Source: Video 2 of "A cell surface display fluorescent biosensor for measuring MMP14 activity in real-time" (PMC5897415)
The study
The authors build a plasmid-encoded sensor for the membrane protease MMP14 and test it in living cells, mainly human umbilical vein endothelial cells (HUVECs). The sensor sits in the plasma membrane; it is designed so that cutting by MMP14 removes an outer blocking domain and lets the sensor bind MG2P, a cell-impermeable dye that fluoresces far-red only when bound. A blue fluorescent protein (BFP) on the inner end marks all sensor, cut or uncut.

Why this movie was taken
It is a photobleaching (FRAP) experiment on a living endothelial cell expressing the sensor, with MG2P in the medium (10 nM). A small region of the cell surface, 10 µm across, was bleached in both channels at once (405 nm and 640 nm lasers). The bleached area is not marked in the frames shown. Left: BFP-sensor, grayscale. Middle: MG2P, grayscale. Right: overlay, sensor blue, MG2P pink. Spinning-disk confocal, about 5 s between frames, printed clock 0 to 367 s. Scale bar 5 µm. It is unsure which printed time matches the bleach.

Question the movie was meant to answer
How do the sensor and dye signals in the bleached region behave over time, and do the two differ?

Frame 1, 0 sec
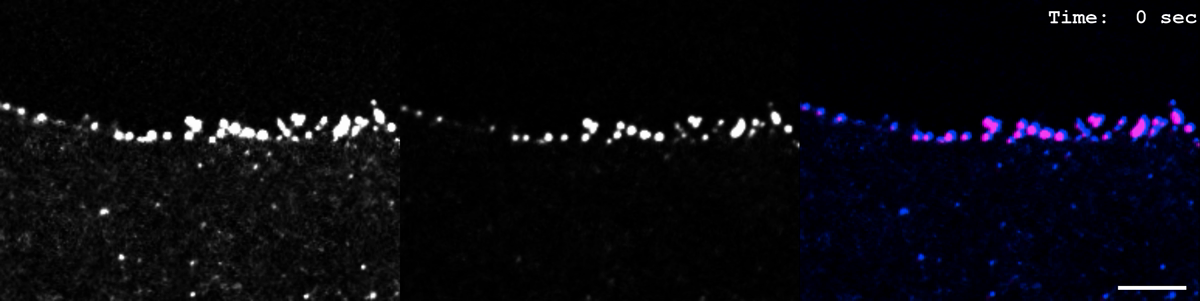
This endothelial cell carries an MMP14 sensor in its plasma membrane. MMP14 is a membrane-anchored protease that, in endothelial cells generally, cuts pericellular matrix and activates proMMP2 during migration and sprouting. Here its cutting should unblock the sensor's outer domain so that MG2P can bind and fluoresce, while BFP on the cytoplasmic end reports all sensor.

The sensor is concentrated in puncta along the cell's free edge, probably small protrusions, membrane folds or clusters, with a faint haze and scattered spots over the cell body. MG2P lights most of the edge puncta strongly, so unblocked sensor is exposed there; the constant sideways offset between the two signals looks like channel misregistration rather than separate compartments. Most spots over the cell body show BFP with little MG2P. They may be intracellular vesicles beyond the dye's reach, or uncut sensor; this frame cannot distinguish them. One stretch of edge is dimmer in both channels, but whether it has been bleached or simply holds less sensor is unclear.

Bleaching asks how the signal returns. BFP needs unbleached sensor to arrive by diffusion or trafficking. MG2P needs arriving dye-bound sensor, fresh cutting followed by binding, or replacement of bleached dye from the medium.

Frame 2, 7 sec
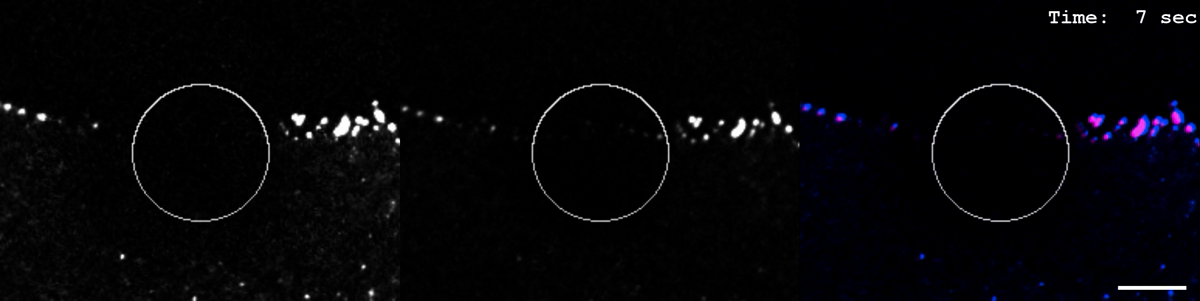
The bleach fell between these two frames. The edge puncta and the fainter sensor behind them have lost nearly all BFP and most MG2P inside the circle, which matches the stated 10 µm spot, and the loss reaches about 1 µm past it along the edge on both sides. The membrane and sensor are presumably still there, with their fluorophores destroyed, so this is not evidence of shedding or lost MMP14 activity. The clock 0 frame is therefore pre-bleach, and the dimmer stretch of edge noted then simply held less signal.

A few puncta near the circle's edge farther from that dim stretch keep faint MG2P with almost no BFP. Weaker bleaching at the rim probably explains this better than recovery, though very early dye replacement is possible. The BFP haze over the cell body drops by about half even well outside the circle, while most edge puncta there lose much less. Stray bleaching light or an illumination change could contribute, but mobile diffuse sensor passing through the spot during the bleach would also do this. Puncta farther along the edge stay bright in both channels, leaving a nearby pool of unbleached sensor.

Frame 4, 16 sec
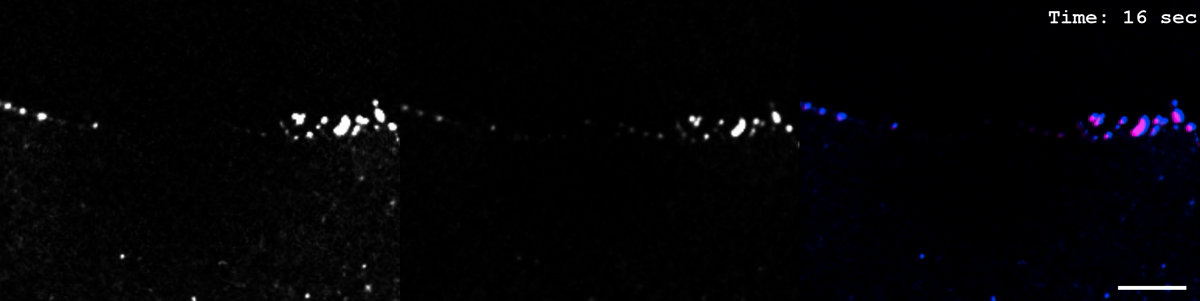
The edge puncta in the bleached spot are starting to regain MG2P, while BFP has barely begun to return. MG2P strengthens in several faint puncta toward the bright cluster, and by clock 16 weak spots can be made out across the bleached edge, at fixed positions. The gain is small, but it runs against the trend outside: unbleached puncta are already losing MG2P, clearly in the smaller ones and in those on the far side of the bleached stretch, while their BFP holds better. Imaging bleaching of the dye probably causes that loss, so the bleached puncta must be gaining dye faster than the net rise shows.

Unbleached, dye-bound sensor moving in should carry BFP too, yet BFP shows only a few very faint spots on the side next to the bright cluster. The early MG2P return is therefore better explained by fresh dye from the medium binding sensor already in these puncta, probably at sites whose dye was bleached and then lost. New MMP14 cutting could add sites but is not needed to explain this. Recovery of some bound dye from a reversible dark state, and some lateral arrival near the rim, remain possible, as does lower sensitivity to BFP.

The earlier suggestion of weaker bleaching at the rim may still explain the signal at clock 7, but not its subsequent rise.

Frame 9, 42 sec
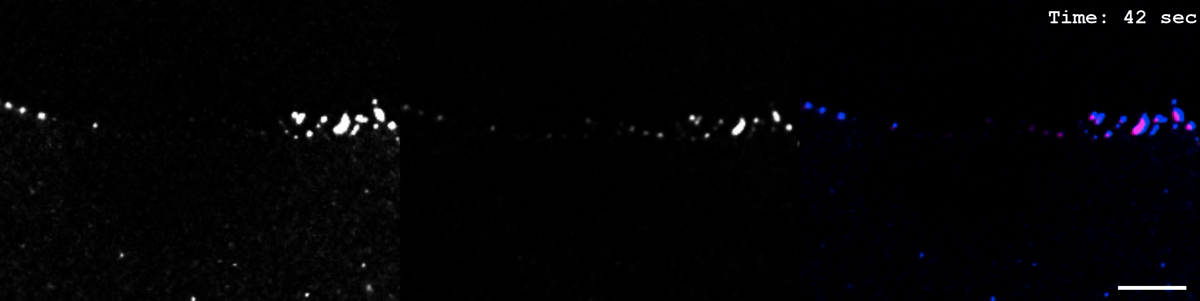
The bleached edge puncta keep regaining MG2P slowly while their BFP stays nearly absent, so the dye is renewing faster than the sensor. The puncta nearest the bright cluster now stand out as MG2P spots with little BFP, and some weaker ones farther along the edge have strengthened too. They brighten in place, which supports fresh dye from the medium binding sensor already there, at sites left vacant by loss of bleached dye or newly opened by cutting; these frames cannot separate the two.

The unbleached cluster holds its positions but loses over a quarter of its MG2P on average since clock 16, and several puncta about half, while its BFP hardly changes. The sensor is thus still there and its dye is going dark, most simply by imaging bleaching that outruns renewal. The same drain must act on the bleached puncta, so their rise underestimates how fast dye arrives.

BFP there shows only very faint edge spots, so little unbleached sensor has entered. A freely diffusing membrane protein would often have begun visibly refilling a spot this size by now, so the sensor in these puncta is probably confined or slow to exchange. The BFP-only cell-body spots shift or come and go between frames, as mobile vesicles would, though drifting out of focus is also possible.

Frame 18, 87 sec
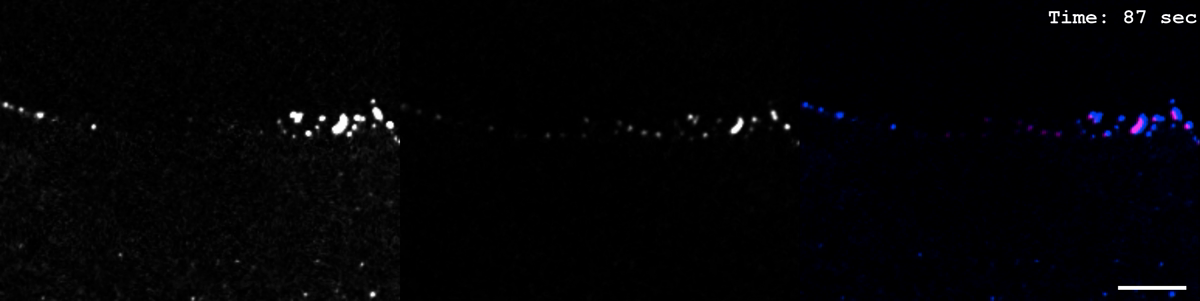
The bleached edge puncta are still gaining MG2P, by about a quarter since clock 42, though more slowly than at first. The gain is uneven: one of the puncta near the bright cluster rises most, while some on the far side barely change. The unbleached cluster loses about as large a fraction of its MG2P over the same time while keeping nearly all its BFP. Bleached and unbleached puncta are therefore moving toward each other, as expected if each is settling to a balance between fresh dye binding and imaging bleaching.

BFP at the bleached edge is now creeping up, but only as very faint specks more than a minute after the bleach, even though bright sensor puncta sit within micrometres. This strengthens the case that sensor in the puncta exchanges slowly. The diffuse sensor over the cell body behaves differently: its faint BFP inside the bleached area has risen while the haze outside has faded, so the dark patch is filling in. That probably reflects freely moving membrane sensor, although the signal is weak and haze from other depths could contribute.

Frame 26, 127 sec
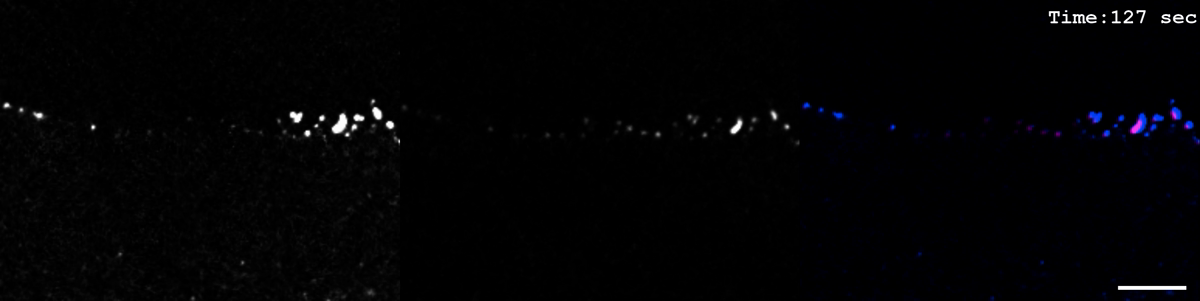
The bleached puncta now seem close to a balance between gaining and losing MG2P, while their sensor still exchanges very little. Their MG2P stays at nearly the same fixed sites and brightness for another 40 seconds, whereas the neighbouring unbleached cluster loses roughly a fifth to a third of its MG2P, with its BFP almost unchanged. The gap is now narrowing because the unbleached puncta lose signal, probably to imaging bleaching, and continued dye replacement is probably offsetting the same loss in the bleached ones. A flat signal here therefore does not mean that binding has stopped.

BFP at the bleached edge is a row of very faint specks that roughly match the MG2P sites. They did not grow measurably over this interval, but they are clearer than at clock 42, so a trickle of new sensor or slow recovery of some BFP is more likely than mere survivors of the bleach. The bright cluster barely moves, which fits sensor held in stable edge structures. Several BFP spots over the cell body have faded or disappeared, through vesicle movement, focus or bleaching.

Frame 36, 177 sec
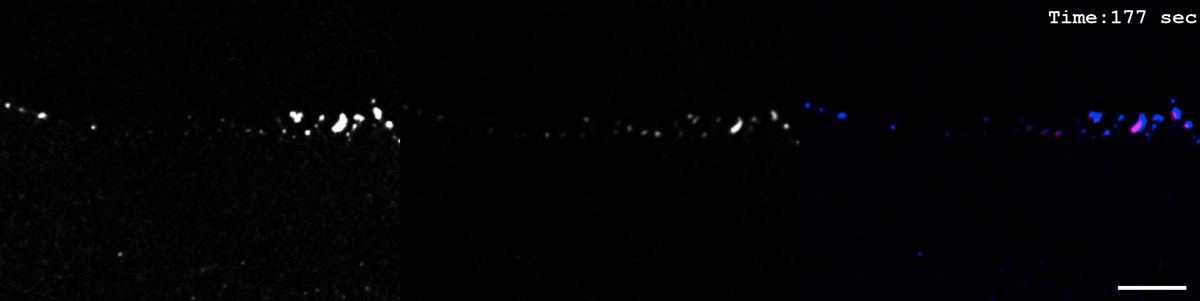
The bleached puncta keep their MG2P on its plateau while their BFP inches upward, so sensor exchange is very slow rather than absent. The same MG2P spots persist in place with only flicker-sized changes. The BFP specks, still faint, are somewhat brighter than at clock 127, over several puncta rather than only beside the bright cluster. The cluster keeps its arrangement, so most sensor at this edge still behaves as immobile on this timescale.

The unbleached puncta continue to lose MG2P, more slowly now, so they too are nearing a lower balance. In other work malachite-green dyes of this class bind their protein partner with sub-nanomolar affinity (PMC5671578), so some bleached dye may still occupy sites, or bleaching may have damaged them. Tight binding would also make rapid loss of intact dye less likely, leaving release of photodamaged dye, previously empty sites or new MMP14 cutting as sources of the early gain. One BFP spot over the cell body stays in place as it dims, so fading there need not mean vesicle movement.

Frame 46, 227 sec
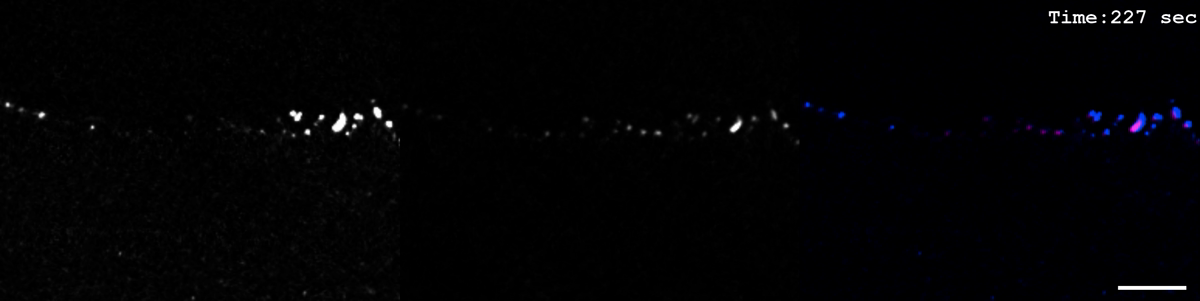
The bleached puncta hold their MG2P at the same fixed sites, and their BFP continues its slow climb. The specks remain far dimmer than the cluster, but their average is now several times that at clock 16, and it has risen while the unbleached puncta lost BFP, so better focus does not explain it. The rise includes puncta in the middle of the bleached stretch and does not spread as a front from the bright cluster, as sensor diffusing along the edge from that side might produce. Arrival from the diffuse membrane pool, delivery by vesicles or slow recovery of some BFP from a dark state would fit. In cancer-cell invadopodia, MMP14 itself is resupplied mainly by vesicles, with time constants of 26 and 259 s (PMC3325185); whether this sensor follows that route is unknown.

Most sensor still has not exchanged nearly four minutes after the bleach. Cytoskeletal anchoring, clustering, or narrow necks joining small protrusions to the cell could each hold it, and the frames cannot choose among them.

Some smaller unbleached BFP puncta and the persistent cell-body spot end dimmer without moving, which fits imaging bleaching, although the spot also flickers. A similar loss hides part of any new sensor or dye, so the MG2P plateau does not show that binding or MMP14 cutting has stopped.

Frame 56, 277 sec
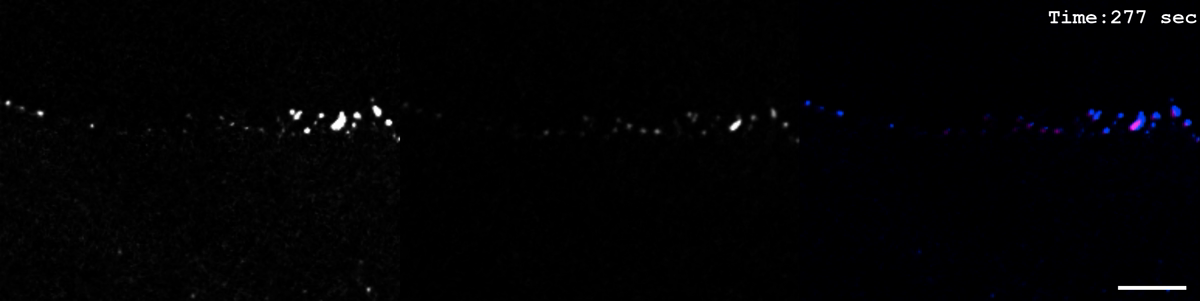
The bleached puncta stay on their MG2P plateau: they look slightly dimmer in this frame, but averaged over neighbouring frames the change is within flicker. The unbleached cluster has by now lost most of the MG2P it had at clock 16 and is levelling off too, with many of its puncta overlapping the bleached ones in MG2P brightness. Both groups probably sit near the level where fresh dye binding matches imaging bleaching, so a plateau means balanced turnover rather than a finished refill. It does not show that MMP14 has stopped cutting, because a low rate would be masked.

The BFP specks beside the bleached MG2P spots have stopped rising clearly; they flicker and remain far below the neighbouring cluster, whose puncta hold their positions. A small amount of sensor, or of recovered BFP, has appeared in the bleached puncta since the bleach; substantial refilling has not.

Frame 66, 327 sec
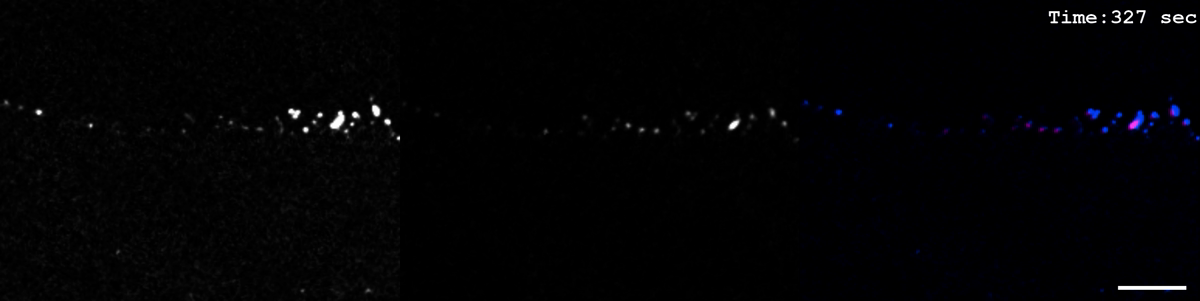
The bleached puncta stay in the same state: they keep modest MG2P at fixed sites, and their BFP remains a row of faint specks that no longer rises. The unbleached cluster's MG2P is also steady now, which fits both groups having reached a balance between dye binding and imaging bleaching. More than five minutes after the bleach, the dye has renewed to a level comparable with its unbleached neighbours, while the sensor's BFP is still only about a seventh of theirs.

Where the bleached stretch meets the bright cluster, the faintest BFP changes between separate specks and a short curved streak. This could be a thin membrane fold or protrusion moving slightly, but it is close to the noise and does not extend into the bleached puncta, so it is not evidence of sensor entering. The cluster's larger puncta keep their arrangement, while the outermost edge punctum on the opposite side ends somewhat dimmer, through bleaching or focus.

The high MG2P relative to BFP in the bleached puncta does not mark extra MMP14 cutting: bleaching destroyed their BFP reference, and only the dye could be replaced from outside.

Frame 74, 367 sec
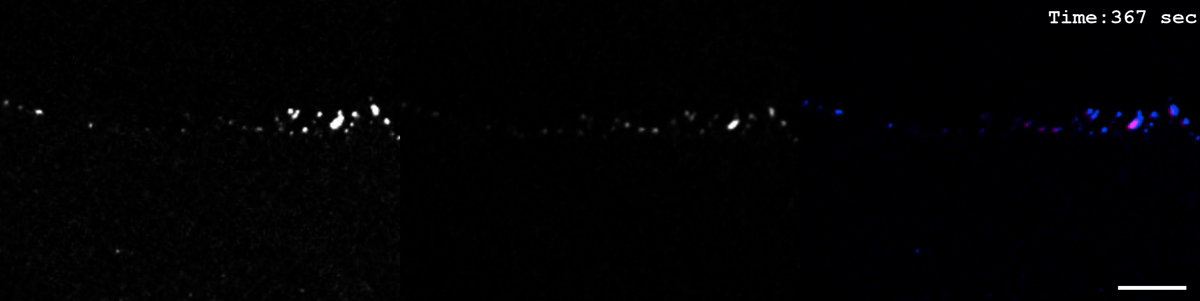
The system did not visibly change over these last 40 seconds. The bleached puncta keep faint, partial MG2P at the same sites, and their BFP specks only flicker. The faint streak beside the bright cluster breaks up into specks without advancing, and several smaller unbleached puncta dim slightly in place, as imaging bleaching would produce. The cell-body spot flickers at a level well below its start without moving, so imaging bleaching probably contributes to its fading.

Six minutes after the bleach, the two signals clearly differ in time course and in relation to their neighbours. MG2P returned early and levelled off at about two thirds of the average in the unbleached cluster, largely because that cluster itself lost most of its MG2P. BFP crept up over minutes to only about a seventh of its neighbours' level. Against their own pre-bleach brightness both reach a tenth or so at most. The simplest reading is sensor held in stable edge structures while fresh dye binds from the medium and imaging bleaches it again. Some bound dye may instead have recovered from a reversible dark state. Repeating the bleach after dye washout would help test this, and blocking MMP14 would test whether new cutting contributes.

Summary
MMP14, a membrane-anchored protease, is designed here to cut a surface sensor so that it can bind MG2P from the medium; BFP on the inner end reports all sensor. At clock 0 this endothelial cell concentrates sensor in edge puncta, most with strong MG2P, while spots over the cell body show mainly BFP. By 7 s the bleach has destroyed nearly all BFP and most MG2P along one stretch of edge, reaching about 1 µm past the marked circle. MG2P begins returning at fixed puncta by 16 s, keeps rising to about 90 s and then levels off. BFP creeps up more slowly, roughly threefold from 42 to 277 s, but stays very faint. Meanwhile the unbleached cluster loses about three quarters of its MG2P between 16 and 367 s, against about 30% of its BFP, so the two groups' MG2P levels converge. The puncta keep their arrangement, so most sensor probably sits in stable structures with little exchange, while fresh dye probably binds at sites already there and imaging bleaches it again. The faint diffuse sensor over the cell body refills relative to its surroundings, so that pool is probably mobile.

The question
The two signals differ. MG2P returns early, then holds a plateau that ends at about two thirds of the average in the unbleached cluster; BFP rises slowly over minutes to only about a seventh. Against the pre-bleach display both reach a tenth or so at most, so the contrast lies in timing and in comparison with unbleached neighbours. Compare clock 0 and 7 for the loss, 16, 42 and 87 for the MG2P gain, and 42, 177 and 277 for the slow BFP rise. The movie answers qualitatively how the signals behave and that they differ, but only partly why. Fresh dye binding sensor already in place fits best; dye recovery from a dark state, new MMP14 cutting and a small supply of new sensor remain possible. Heavy MG2P loss during imaging, display saturation before the bleach, weak BFP and a single cell prevent firm rates or mobile fractions.

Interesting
1. MG2P returns unevenly: most in some puncta near the unbleached cluster, moderately in two farther along, and hardly at all in two bright puncta just outside the circle on the far side. Puncta size, bleach depth, damaged binding sites or dye access could explain this. The pattern is fairly clear, the cause uncertain. Moving the spot and measuring each punctum's bleach depth and recovery, with and without dye, would test it.

2. Edge puncta differ in MG2P relative to BFP: at clock 0 those on the far side of the bleached stretch show BFP with weak MG2P. Local MMP14 activity, dye access or internal sensor could differ. I am moderately sure of the difference, less of its meaning. MMP14 inhibition, an uncleavable sensor and an always-unblocked sensor would separate these.

3. Unbleached puncta lose far more MG2P than BFP, except one large punctum that stays near display saturation. In the study's Video 1, with no bleach described, the balance is reversed: over 240 s BFP falls by about half and MG2P by only about a third. Stronger far-red illumination here is the likely reason, though settings, display and dye supply may differ; dye loss or endocytosis is possible. Varying the illumination interval and dye concentration, and blocking endocytosis, would test this.

